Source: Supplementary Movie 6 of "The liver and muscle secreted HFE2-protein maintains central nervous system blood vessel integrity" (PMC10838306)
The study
The authors ask whether two related proteins found in blood serum, RGMa and HFE2 (written Hfe2 in the movie), affect the barrier between blood and the central nervous system in mice.

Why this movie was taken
It compares two treatments of wild-type mice, given intravenously, with the barrier assessed 24 h later. Left panel: RGMa alone. Right panel: RGMa plus HFE2. Anaesthetised mice received Texas Red-labelled 70 kDa dextran by tail vein and were imaged by multiphoton microscopy through a cranial window over the parietal cortex. Frames are maximum projections of a stack about 200 µm deep (10 µm steps). The colours are assigned: green is the dextran signal; red marks vessel regions excluded from measurement, so green and red overlap as orange or yellow; the blue circle is the area used for background correction. The colour key is taken from Movie 4, as the caption's cross-reference seems misnumbered. A red dot moves along a 0 to 40 min timeline at the bottom. Scale bar 50 µm.

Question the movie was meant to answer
How is the dextran distributed in and around the vessels over about 40 min under each treatment?

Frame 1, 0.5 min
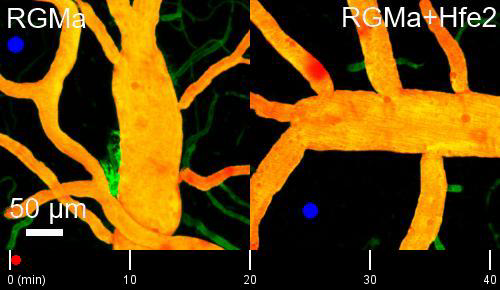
The movie shows the surface and shallow vessels of the mouse parietal cortex, where endothelial cells sealed by tight junctions, and carrying little transcytosis, normally keep large plasma molecules in the blood; pericytes and astrocyte endfeet, unlabelled here, support that seal. The 70 kDa dextran, close to albumin in size, serves as a plasma tracer, so signal building up outside the lumen would report leakage. RGMa is known to bind neogenin and to act as a BMP co-receptor; HFE2 (hemojuvelin) is its relative and shares these partners, so it might compete with or modify RGMa's action. The test is whether endothelium exposed for 24 h to RGMa, with or without HFE2, retains the tracer.

At 0.5 min dextran already fills the large, probably pial vessels, their branches and the thinner unmasked microvessels in both mice, so those thin profiles are perfused lumens, not leakage. Most tissue between vessels is still dark, indicating little widespread escape. The exception is a bright, fibrous patch against the large vessel in the RGMa mouse. It could be dextran already in the perivascular space, perhaps along matrix fibres or in perivascular cells, but collagen signal or autofluorescence is also possible; only its growth or spread would favour leakage.

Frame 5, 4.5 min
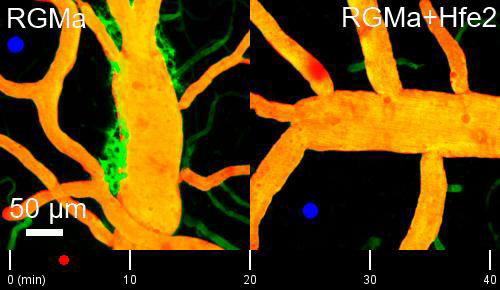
The large vessel in the RGMa mouse is now leaking. The original patch brightens and lengthens along the wall, and dextran appears from about 1.5 min at separate sites near the upper branches, on both flanks, strengthening by 4.5 min. This growth makes static collagen or autofluorescence an inadequate explanation. Plasma tracer is probably crossing the endothelium at several weak points, or spreading along the wall from fewer; the movie cannot separate opened junctions from increased transcytosis.

Escaped dextran forms a mesh with dark gaps, as if it fills fluid spaces around unlabelled cells and fibres. It hugs the vessel and overlaps its edge, while tissue farther away stays dark, so perivascular or pial layers probably hold it for now. The thin microvessels gain no obvious halo.

In the RGMa plus HFE2 mouse, dextran remains within the lumens, consistent with HFE2 countering RGMa's effect, though these are single fields with different vessels.

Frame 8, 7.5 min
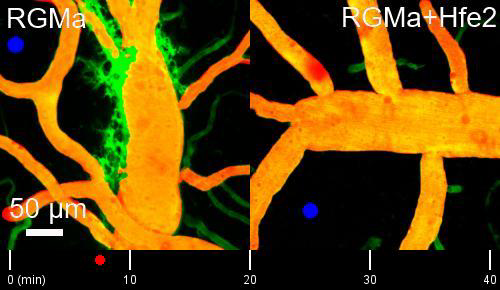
The RGMa vessel's leak is growing fastest near the branch junction. There, a small spot of dextran at 4.5 min becomes a dense pool by 5.5 min, while a strip filling along the wall joins it to the lower patch, and tracer also packs the cleft between the trunk and its small upper branch. This suggests a new or enlarging weak point at the junction, with tracer tracking along the wall. The lower patch divides: its upper end brightens, but its lower half dims by about a sixth, so escape there is probably waning while it peaks elsewhere. The opposite flank gains modestly, so leakage is focal.

From 6.5 min the upper pool extends fine, branching strands around dark, cell-sized gaps, reaching roughly 40 to 50 µm beyond the wall by 7.5 min. Dextran is probably moving through narrow extracellular paths between unlabelled cells, though uptake into cell processes is possible. The projection cannot show whether it has entered brain tissue or still lies in pial layers, but confinement against the vessel now looks less complete. The exclusion mask retreats where bright tracer lies over the vessel's edge, so this is not constriction.

The RGMa plus HFE2 vessels still show no escape; their thin perfused branches are unchanged.

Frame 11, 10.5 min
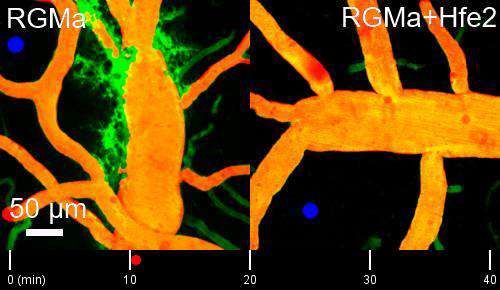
The RGMa vessel's leak now slows after its steep rise. Escaped tracer climbs until about 9.5 min and then levels, while the dense core at the junction begins to dim and tracer keeps spreading outward from it. Rounded dark gaps become clearer there; these are probably unlabelled cells bathed by tracer-filled extracellular space, although filled cell processes remain possible.

The opposite flank, which had paused, joins in. Between 8.5 and 9.5 min tracer beside the upper trunk thickens and sends branching strands outward, so leakage is no longer concentrated on one side of the junction. In the lower patch one spot brightens, with fine radiating strands, while the patch's lower half goes on dimming. Supply or drainage therefore probably varies along the wall, with escape weakening at the lowest site first. The lumen also begins to dim.

One thin microvessel beside the RGMa vessel loses tracer continuity from about 9.5 min. Blood cells may be displacing plasma in a slowed or plugged segment, but a small depth shift could do the same.

The RGMa plus HFE2 vessels still retain their dextran.

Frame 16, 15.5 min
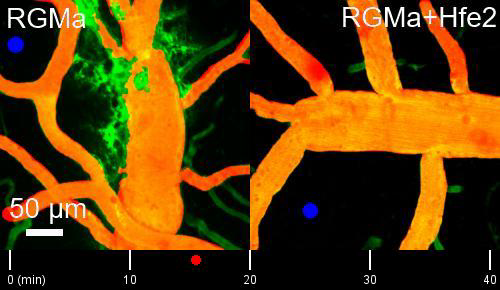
The RGMa vessel remains leaky, but the escaped dextran is now redistributing more than advancing. The dense pool at the branch junction holds its outer reach while its strands blur into a fainter haze, and the opposite flank turns hazier too. Tracer is probably diffusing from the brighter paths into neighbouring spaces, with new supply roughly balancing spread. The lower patch keeps its one bright spot, but its lower half loses about another quarter of its signal, faster than the lumen dims, so tracer there is being dispersed without being fully replaced.

From 13.5 min a ring-like patch of dextran appears within the vessel's outline just below the junction, and by 15.5 min it is about 1.7 times as bright as the lumen beside it. A revised exclusion mask alone would expose only lumen-level signal, so tracer is probably collecting on the vessel's surface, perhaps around or in an unlabelled perivascular cell.

The RGMa plus HFE2 vessels still retain dextran. A round, tracer-poor spot about 10 µm wide at a branch mouth, in place since the first frame, fades from 13.5 min but is still faintly visible at 15.5 min. It may be a wall-attached leukocyte starting to move off, since a freely passing cell would not stay so long.

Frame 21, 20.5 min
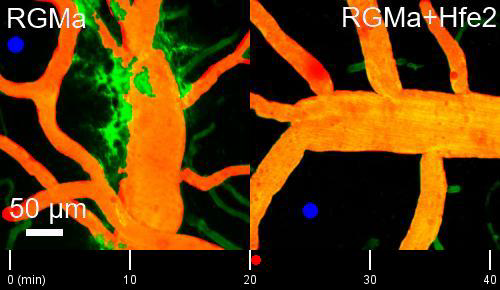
The RGMa vessel still feeds dextran into its surroundings, but slowly. Tracer thickens along the wall between the junction pool and the lower patch, while the outer strands keep softening into haze without a clear new advance. Seepage and diffusion are therefore probably close to balance, with the perivascular or pial layers still holding most of the tracer.

The ring-like patch within the vessel's outline widens to nearly twice its earlier area and becomes more irregular, at about twice the lumen's brightness, which fits tracer spreading over the vessel's surface. Another patch builds where vessels cross below the main trunk: it passes lumen brightness from about 18.5 min and reaches about 1.6 times it at 20.5 min. Exposed lumen would not be that bright, so tracer is probably gathering on or beside these vessels, from a local leak or by tracking along the wall.

The RGMa plus HFE2 vessels still retain dextran. Several of them brighten together between 19.5 and 20.5 min, a small side branch most, so the imaged depth probably shifted. A round tracer-poor spot in that branch becomes sharp again; it has been there since the first frame, so it is a fixed, wall-attached object, possibly a leukocyte, and no halo forms around it.

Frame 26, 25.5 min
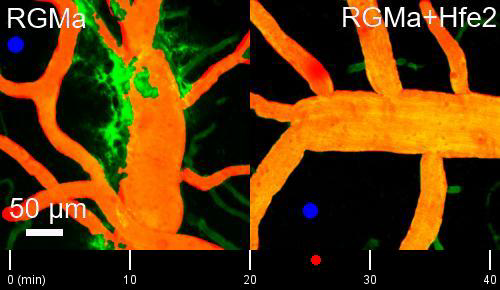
The RGMa vessel's leak has nearly plateaued. The pools on both flanks keep their reach, and the dark gaps near the wall soften slightly, so dextran is probably still equilibrating through perivascular spaces, with slow supply offsetting diffusion or clearance. A smaller plasma-to-tissue gradient or resistance from the surrounding layers could slow net escape; the plateau does not show that the endothelium has resealed.

The patch within the vessel's outline lengthens downward into a curved shape and gains about a third in area, at about twice the lumen's brightness, so tracer is probably still creeping over the wall. The patch at the lower vessel crossing brightens until about 23.5 min, to nearly twice the lumen, and then holds without clear outward spread. Brightness above the lumen makes a merely revised mask an inadequate explanation for either patch.

The RGMa plus HFE2 vessels still retain dextran. The round tracer-poor spot in one branch stays put; it weakens at 24.5 and 25.5 min but is still visible. An object fixed at one place on the wall since the movie began is more likely an adherent leukocyte than a passing cell, and no tracer escapes around it. Thin microvessels in both mice remain without growing halos.

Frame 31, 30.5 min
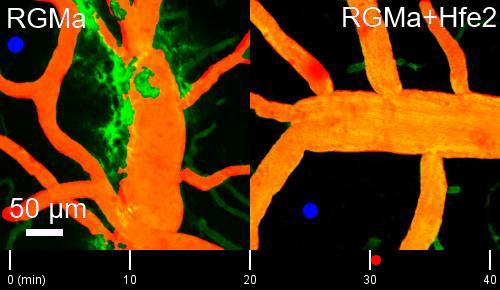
The RGMa vessel's leak stays on its plateau overall, but tracer is shifting between sites. The junction pool and the opposite flank keep their reach and dim by about a tenth, only slightly more than the lumen, so they are probably evening out with little net gain. Beside the small upper branch, in contrast, tracer brightens by about 30% over its level of the preceding minutes, so seepage or spread along that wall continues. The patch at the lower vessel crossing has lasted about 10 min without spreading into nearby tissue and is now fading, so supply there is probably waning. The patch over the main vessel becomes a little more hooked, still about twice the lumen's brightness.

The RGMa plus HFE2 endothelium still retains dextran about 30 min into imaging: the tissue beside the trunk and lower branch stays dark, and thin microvessels keep sharp edges. The fixed tracer-poor spot in one branch fades almost completely by 30.5 min, as if a long-adherent cell has left or flattened, again without leakage there. Fine streaks along the trunk fit blood cells moving through labelled plasma, so this vessel is probably well perfused, and lack of tracer delivery is an unlikely reason for the missing leak.

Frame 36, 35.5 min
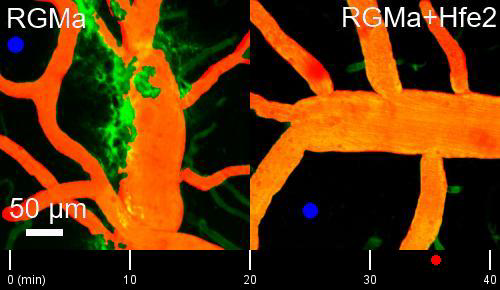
The RGMa vessel's leak is past its peak in the outer pools but still active at the wall. The junction pool dims by about a sixth and the opposite flank by about a tenth, close to or somewhat beyond the fall in the lumen, so escaped dextran there is dispersing or tracking the shrinking plasma supply. Along the wall between the junction pool and the lower patch, tracer instead brightens from about 31.5 min and creeps over the vessel's edge. Over the lower trunk, near where the vessels cross, scattered bright streaks gather into a stronger, hooked patch by about 31.5 min and then persist at nearly twice the lumen's brightness. Tracer is probably collecting on or in the vessel wall at both places; a cell-free pocket of plasma inside the vessel is possible but less likely.

The RGMa plus HFE2 endothelium still holds its dextran, with dark tissue beside the trunk and no halos around the microvessels. Its luminal signal dims unevenly, by about a quarter in one small branch but barely in another. Plasma clearance or bleaching should affect the vessels more equally, so a depth shift probably explains most of it, and nothing builds up outside to suggest leakage.

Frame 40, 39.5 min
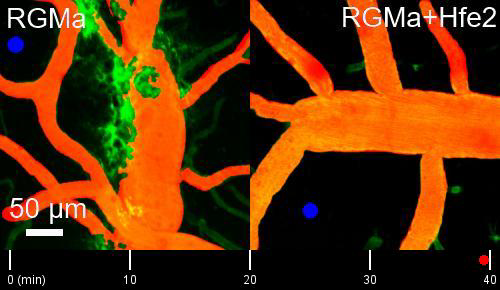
The RGMa vessel ends the movie still surrounded by escaped dextran, with overall leakage and dispersal close to balanced. Most of the visible escape came in roughly the first 10 min. The wall is not quiet, however: from 35.5 to 39.5 min the hooked patch over the lower trunk enlarges by more than half, and tracer brightens again beside the small upper branch and at the junction, while the opposite flank fades slightly. Signal outside stays nearly level although the lumen is about half as bright as at the start, so there is no evidence of resealing. A smaller plasma-to-tissue gradient and confinement by perivascular or pial layers probably limit further spread.

The RGMa plus HFE2 endothelium retains dextran to the end. Dimming continues in the trunk, the lower branch and most strikingly the upper part of one small branch, and a microvessel profile beside the lower branch shortens, yet other branches keep their brightness. This unevenness fits a depth shift, or slower perfusion of the dimmed branch, better than plasma clearance or bleaching, and nearby tissue stays dark.

The contrast fits HFE2 opposing RGMa's barrier effect, but one field per treatment cannot establish that or show the mechanism.

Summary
Brain endothelium normally keeps albumin-sized molecules in plasma through tight junctions and low transcytosis. Here 70 kDa dextran tests that barrier 24 h after treatment. In the RGMa mouse, tracer already lies beside the large, probably pial vessel at 0.5 min. New sites appear from about 1.5 min, and by 7.5 min a dense pool at the branch junction joins the lower patch along the wall, with strands reaching roughly 40 to 50 µm outward. The opposite flank fills further by 9.5 min, when the visible leak has nearly reached its plateau. Afterwards the outer pools soften and slowly fade, while tracer keeps collecting at and over the wall: a ring-like patch from 13.5 min, another at a vessel crossing by 20.5 min and a hooked one from about 31.5 min. These reach roughly one and a half to two times the lumen's brightness, so they are not just uncovered lumen. The RGMa lumen dims by nearly half, so a falling plasma gradient may contribute to the plateau along with confinement by surrounding layers, though bleaching or depth could add to the dimming. In the RGMa plus HFE2 mouse, dextran stays within perfused vessels throughout; late luminal dimming is uneven between branches, fits a depth shift, and brings no signal outside.

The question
After RGMa alone, dextran escapes focally from the large vessel, builds up along both flanks mainly in the first 10 min, and then remains there with slow local rearrangement; the frames at 0.5, 7.5, 20.5 and 39.5 min show this. After RGMa plus HFE2, it remains intravascular, with dark tissue beside the vessels at the same times. The movie answers clearly where dextran goes in these two fields. It answers only partly whether HFE2 protects the barrier: the contrast fits HFE2 opposing RGMa, but each treatment has one field, the vessels differ, and this movie has no untreated or HFE2-only control. It cannot identify the leakage route or molecular mechanism. The study's Movie 7 points to endothelial neogenin: RGMa produces a similar focal leak where neogenin is intact, still growing at 40 min, but not in the field where endothelial neogenin was deleted. In cultured human brain endothelium, RGMa overexpression raises 70 kDa dextran permeability and lowers claudin-5 and ZO-1 (PMC9159795).

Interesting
1. The large RGMa vessel leaks at discrete sites, strongest near a branch junction, while nearby microvessels gain no clear halos. Surface vessels also leak selectively, sparing the capillary bed, in a Huntington's disease mouse (PMC13661524), so venules or junction endothelium may be especially sensitive to RGMa. The focal pattern is quite certain; vessel type and cause are not. Mapping leaks across many mice, then staining for arterial or venous markers, claudin-5, caveolin-1 and neogenin, would test this.

2. Escaped dextran outlines dark, cell-sized gaps, stays near the vessel and forms patches over it that outshine the lumen. It may fill cell-free fluid paths within perivascular or pial layers, or be concentrated by perivascular cells. Confidence is moderate for confinement, low for compartment. Unprojected stacks with labelled astrocyte endfeet, macrophages and basement membrane would help.

3. Round tracer-poor spots about 10 µm wide sit in large vessels of both mice from the first frame. In the RGMa plus HFE2 mouse one stays about 15 min and another 25 to 30 min before fading, without local leakage. They may be adherent leukocytes; confidence is low. Similar spots occur in untreated controls of this study, so they need not reflect treatment. Leukocyte labelling with faster imaging would test this.

